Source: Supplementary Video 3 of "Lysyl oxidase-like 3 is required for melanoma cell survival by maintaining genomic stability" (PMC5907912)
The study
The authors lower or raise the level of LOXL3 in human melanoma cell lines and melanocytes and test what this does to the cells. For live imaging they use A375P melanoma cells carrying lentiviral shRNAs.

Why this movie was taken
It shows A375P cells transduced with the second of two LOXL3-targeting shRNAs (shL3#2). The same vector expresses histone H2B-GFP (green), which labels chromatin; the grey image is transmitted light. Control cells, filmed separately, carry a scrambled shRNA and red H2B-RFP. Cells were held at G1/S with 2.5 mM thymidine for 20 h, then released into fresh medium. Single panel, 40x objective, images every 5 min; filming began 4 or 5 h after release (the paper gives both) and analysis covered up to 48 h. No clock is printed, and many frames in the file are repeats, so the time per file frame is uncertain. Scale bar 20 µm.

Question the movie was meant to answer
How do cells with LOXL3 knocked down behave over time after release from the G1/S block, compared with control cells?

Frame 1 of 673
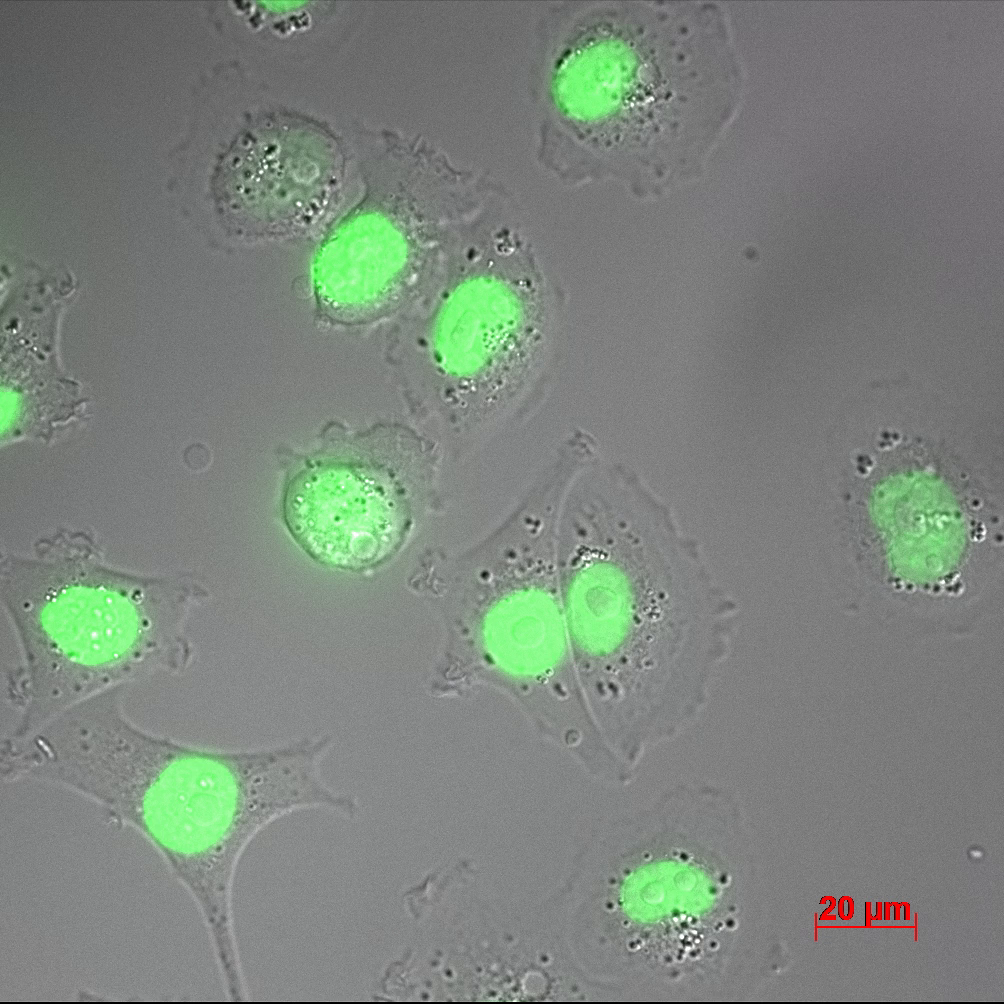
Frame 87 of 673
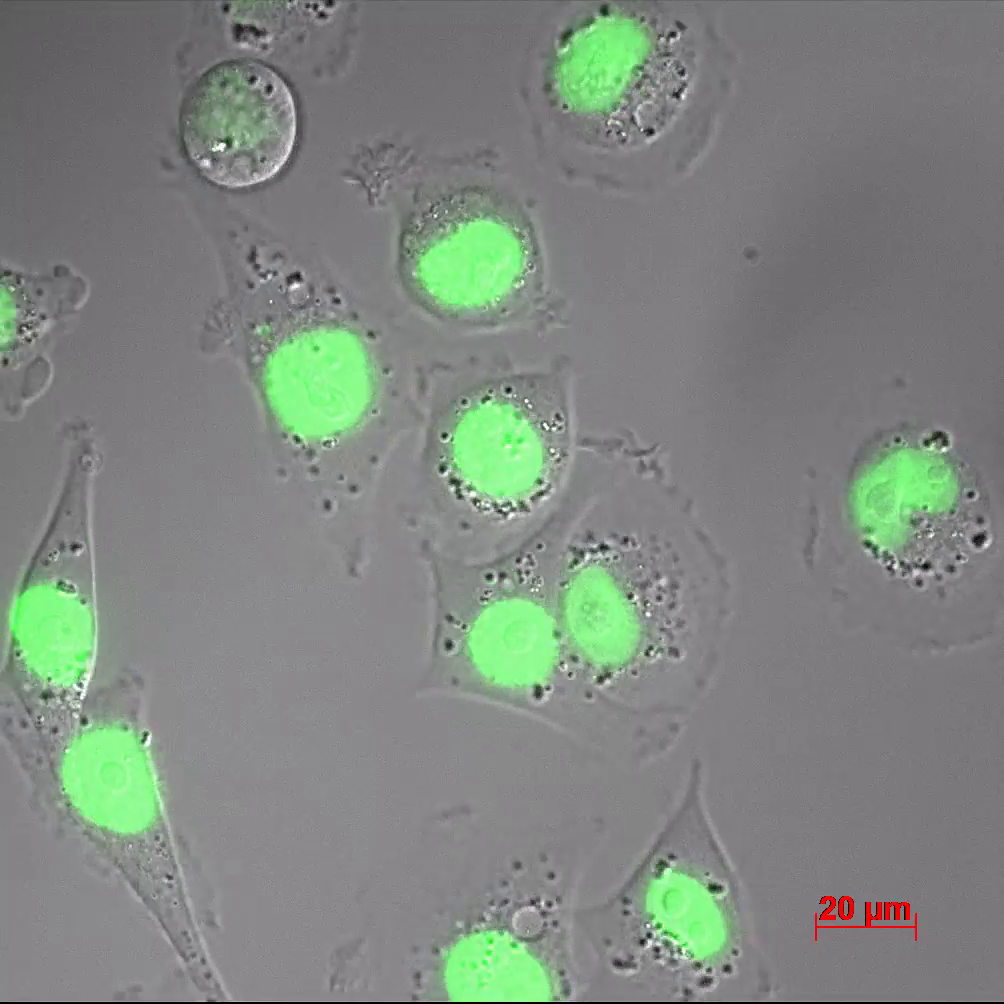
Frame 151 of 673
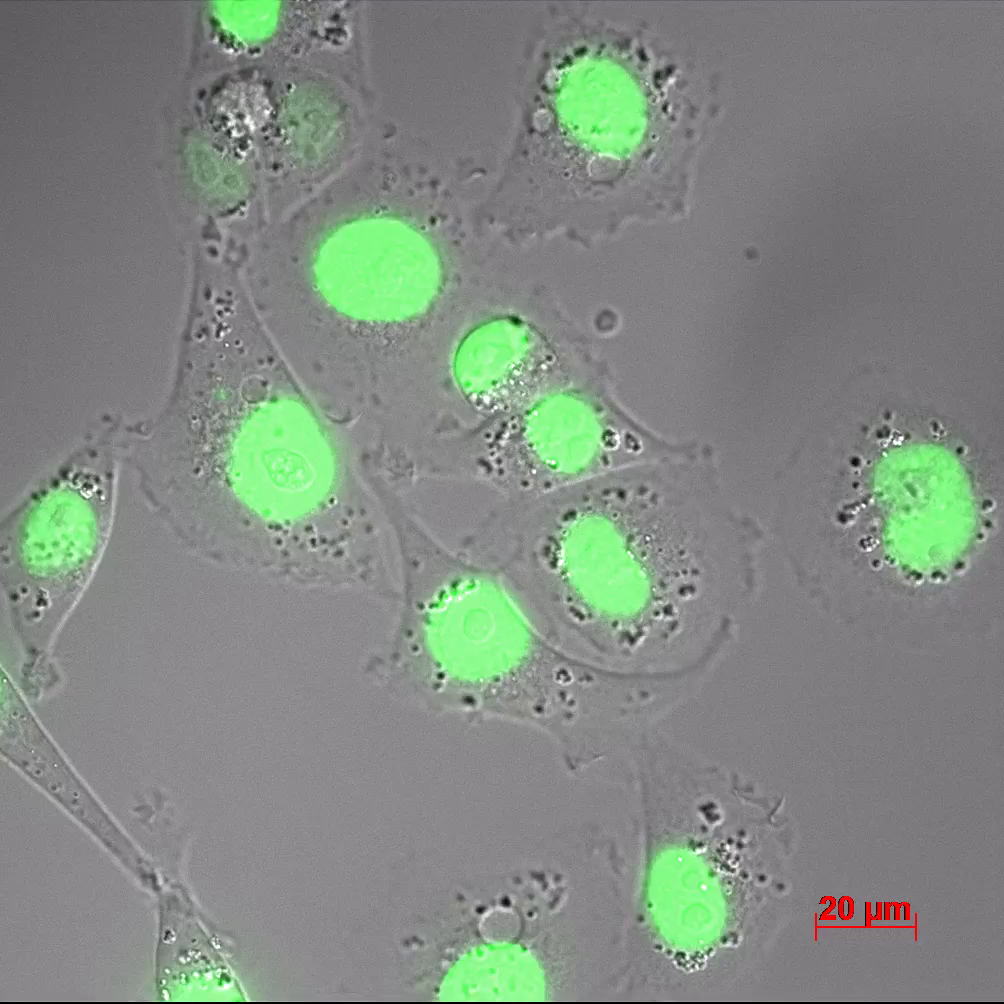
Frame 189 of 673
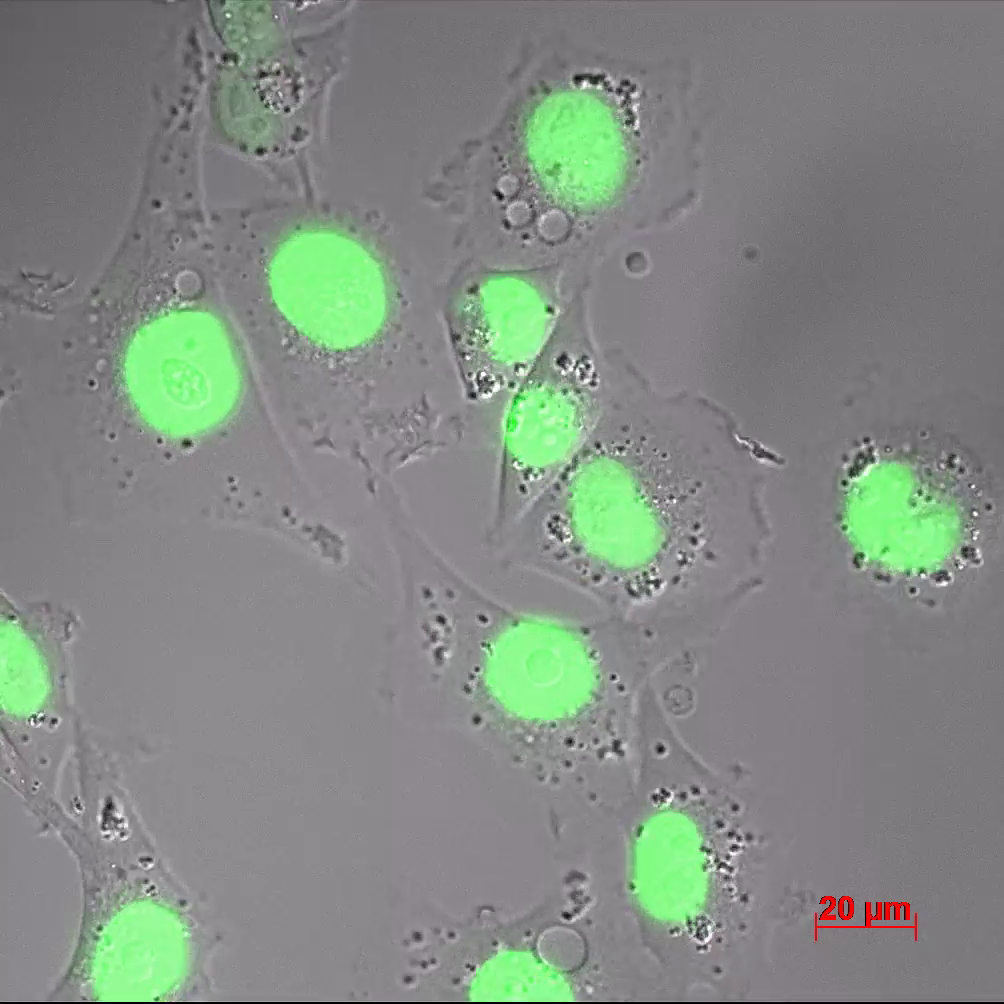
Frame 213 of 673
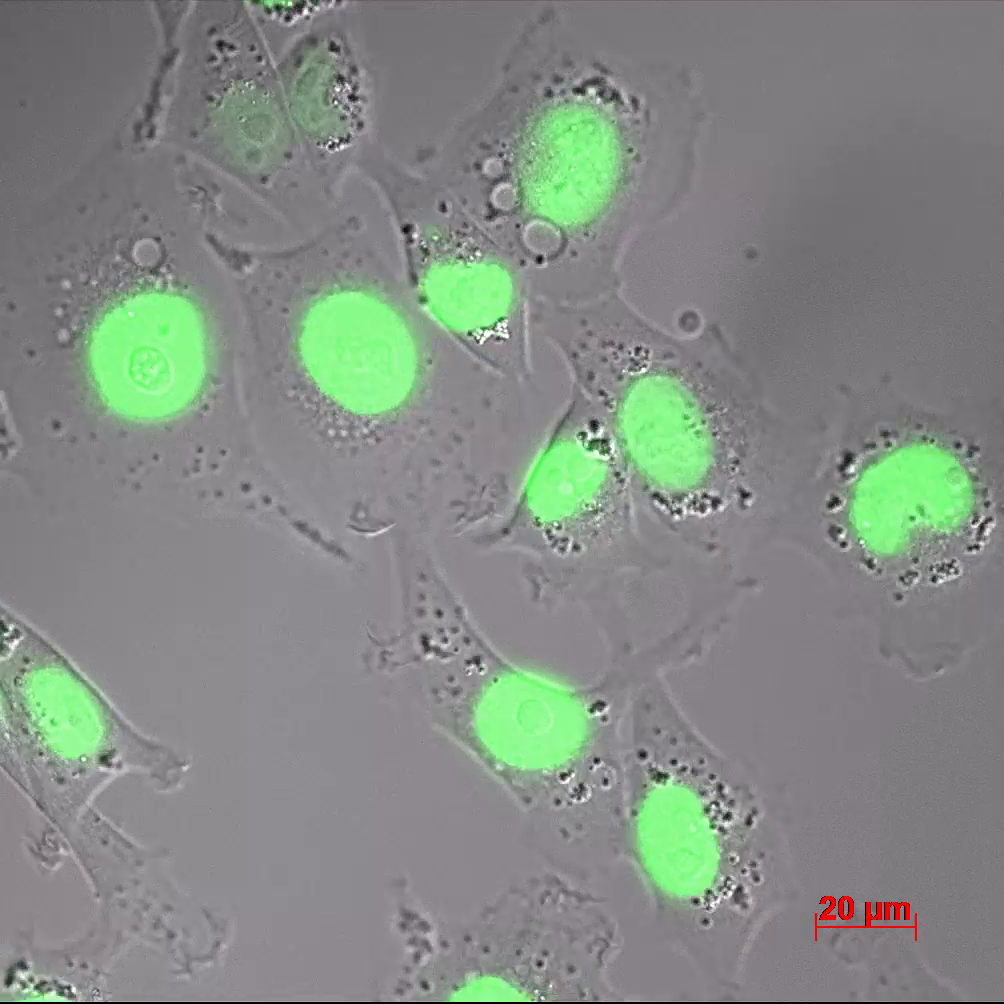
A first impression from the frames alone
A clefted nucleus turns in one direction for more than two full turns, faster on the second, until the cell dies. The cleft works as a built-in pointer. In the sampled frames it goes left (20), upper left (58), right (77), bottom (96), left (151), upper right (192), bottom (213), left (237), top (261) and upper right (269). That is always the same sense, a little over two turns. The first turn takes roughly 130-150 file frames and the second roughly 90. The cleft deepens until the nucleus is nearly bilobed, with vesicles packed around its mouth, and the cell blebs soon afterwards. Dynein- or actin-driven nuclear rotation is known, especially in round, isolated cells. Persistent one-way rotation with progressive indentation before death is less expected, and the earlier notes did not add up the turns. A centrosome and its microtubules sitting in the cleft could both indent and turn the nucleus; that is inference.

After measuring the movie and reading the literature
Notched melanoma nucleus spins one way before death
In one round, isolated melanoma cell the notched nucleus turned clockwise on screen for about two and a half full turns until the cell died, and some nuclei in the control movie also turned clockwise, most of them less far or more slowly.

What drives this turning, and whether it has anything to do with death, cannot be tested in these movies: there is no centrosome marker, no motor inhibitor and no stated viewing side. What can be tested is the turning itself.

A nucleus with a permanent notch is a clock hand. In 1 disc-shaped cell at the right of the LOXL3-knockdown movie, the notch turned clockwise on screen through about 930 degrees, or 2.6 turns, before the cell blebbed at frame 285. Raw angles over 118 distinct images back up by at most 25 degrees. Registering the fluorescent nucleus gives 910 degrees. A nucleolus keeps its place beside the notch, although transmitted-light texture is a weak witness for this nucleus. The first turn took 140 file frames and the second 86, in bursts. The notch did not deepen steadily; it was shallower again before death.

Nucleus or whole cell? Granules stayed nearly in place while the notch moved about 125 degrees, and matched granules showed no net turn. A positive control showed that this method under-reads rotation by a factor of about 4-6. Rigid cell rotation is unlikely; slow cytoplasmic circulation remains possible.

Is it special to knockdown or dying cells? Probably not. Of 60 tracked nuclei in three movies, 10 have a net turn of at least 200 degrees, 5 of them in the control movie, and 4 of those 5 are supported by nucleolar texture. Most of these control turns are smaller or slower, and one is in a moving, elongated cell. One cell of the other knockdown line has a vacuole that circles clockwise before mitosis, but its nuclear texture does not confirm the turn.

All ten large turns are clockwise. That hints at handedness, but the threshold was chosen afterwards, 4 of the 10 fail the texture check at lag 6, and over all tracks the signs are even, 31 against 28. It is a lead only.

The source paper's text, Fig. 6 and supplement text report mitosis, apoptosis and micronuclei, not nuclear turning; supplementary page images were not viewed. The nearest paper opened shows isolated round Caco-2 nuclei turning clockwise at about 50 degrees per hour for more than 8 hours, driven by actomyosin. The speed here would match at about 10 minutes per image, which mitosis timing suggests; this is inference, and the stated 5 minutes would double it.

The best reading is ordinary nuclear rotation made visible by a notch: a new case of a known kind. Tracking isolated control cells at known image orientation, with blebbistatin or a dynein inhibitor, would decide handedness and motor.

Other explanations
1. A centrosome and its microtubules in the cleft both indent and turn the nucleus (reader's inference). For: granular cytoplasm lies at the cleft mouth, and the nuclear centroid shifts away from the cleft (x about 891 with cleft right, about 930 with cleft left). Against: no direct evidence; un-notched nuclei also turn. About 30% as cause of the notch, about 20% as main driver of turning. Untested.
2. Turning is linked to dying or to LOXL3 loss. For: both knockdown nuclei with the longest large turns in this movie belong to cells that die (frames 237 and 285; 2 of 2), and the largest texture-backed control turns are mostly smaller or slower. Against: texture-backed turning in 4 control cells; one shL3#1 cell with a circling vacuole goes into mitosis, though its texture check failed (0.059/0.062/0.054); 68% of shL3#2 cells die anyway. About 15%.
3. Whole cell or cytoplasm turns rigidly. Against: granules stay while the nucleus turns, with low sensitivity. Rigid turning about 8%; partial cytoplasmic circulation about 40%.
4. Clefts close and re-form at new sites. Against: a nucleolus keeps its place beside the cleft and GFP registration agrees. Texture at lag 10 does not help. About 4%.
5. Angle-unwrapping or repeated-frame artefact. Against: repeats removed, two estimates within 4%. About 1%.
6. The all-clockwise result among large turns is chance, selection or tracking error. For: 31 against 28 over all tracks, post hoc threshold, 4 of 10 fail texture at lag 6. Against: 10 of 10 (p = 0.002 if independent and unselected). About 60%.

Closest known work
Nearest paper opened: PMC12387757 (eLife 2025, passages read). Singly isolated, circularly spread Caco-2 carcinoma cells: nuclei turn clockwise seen from the dorsal side, none counter-clockwise, about 50 deg/h, for more than 8 h until division, with cytoplasm circulating the same way; actin and Myosin II responsible. Same: round isolated cell, persistent one-way turning over hours. Differs: A375P melanoma line, notched nucleus, cell dies, no circulation measured, viewing side unknown, no perturbation. Left as new: the cell type, and a fixed notch that travels with the turning nucleus, in 1 cell.
Its discussion cites zebrafish melanophores with the same handedness (Yamanaka and Kondo 2015) and fibroblasts with the opposite one (Tee 2015, 2023); originals not opened.
Search listings only, not opened: PMC6237597 (Caco-2 nuclear rotation), PMC6432717 and PMC9922260 (chiral actin swirling), PMC516025 (cytoskeleton and lobulated HL-60 nuclei).
PMC2711873 (id remembered for dynein-driven nuclear rotation in fibroblasts): not available, so the dynein link is memory only.

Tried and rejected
- Transmitted-light texture registration for this nucleus: too noisy (correlation 0.23, sum -331).
- Annulus and outer-band cross-correlation for granules: correlations 0.15 and 0.24, sums -186 and -420; replaced by patch matching, whose positive control under-read by a factor of about 4-6.
- Texture check of the ten large turns: at lag 6, 4 of 10 fail (main 388,218; control 802,205; shL3#1 270,713 and 428,376); at lag 10, 6 of 10 fail, including this nucleus and its neighbour that dies at frame 237.
- In that neighbour (596,79) a large vacuole does not follow the turn measured for the nucleus after about frame 29.
- General clockwise bias over all nuclei: rejected, 31 against 28.
- Progressive deepening of the cleft: rejected.
- A check returned nothing and was rerun as checks.
- Not run for lack of calls: a whole-cell against nucleus test in the control cells, and viewing of supplementary page images.

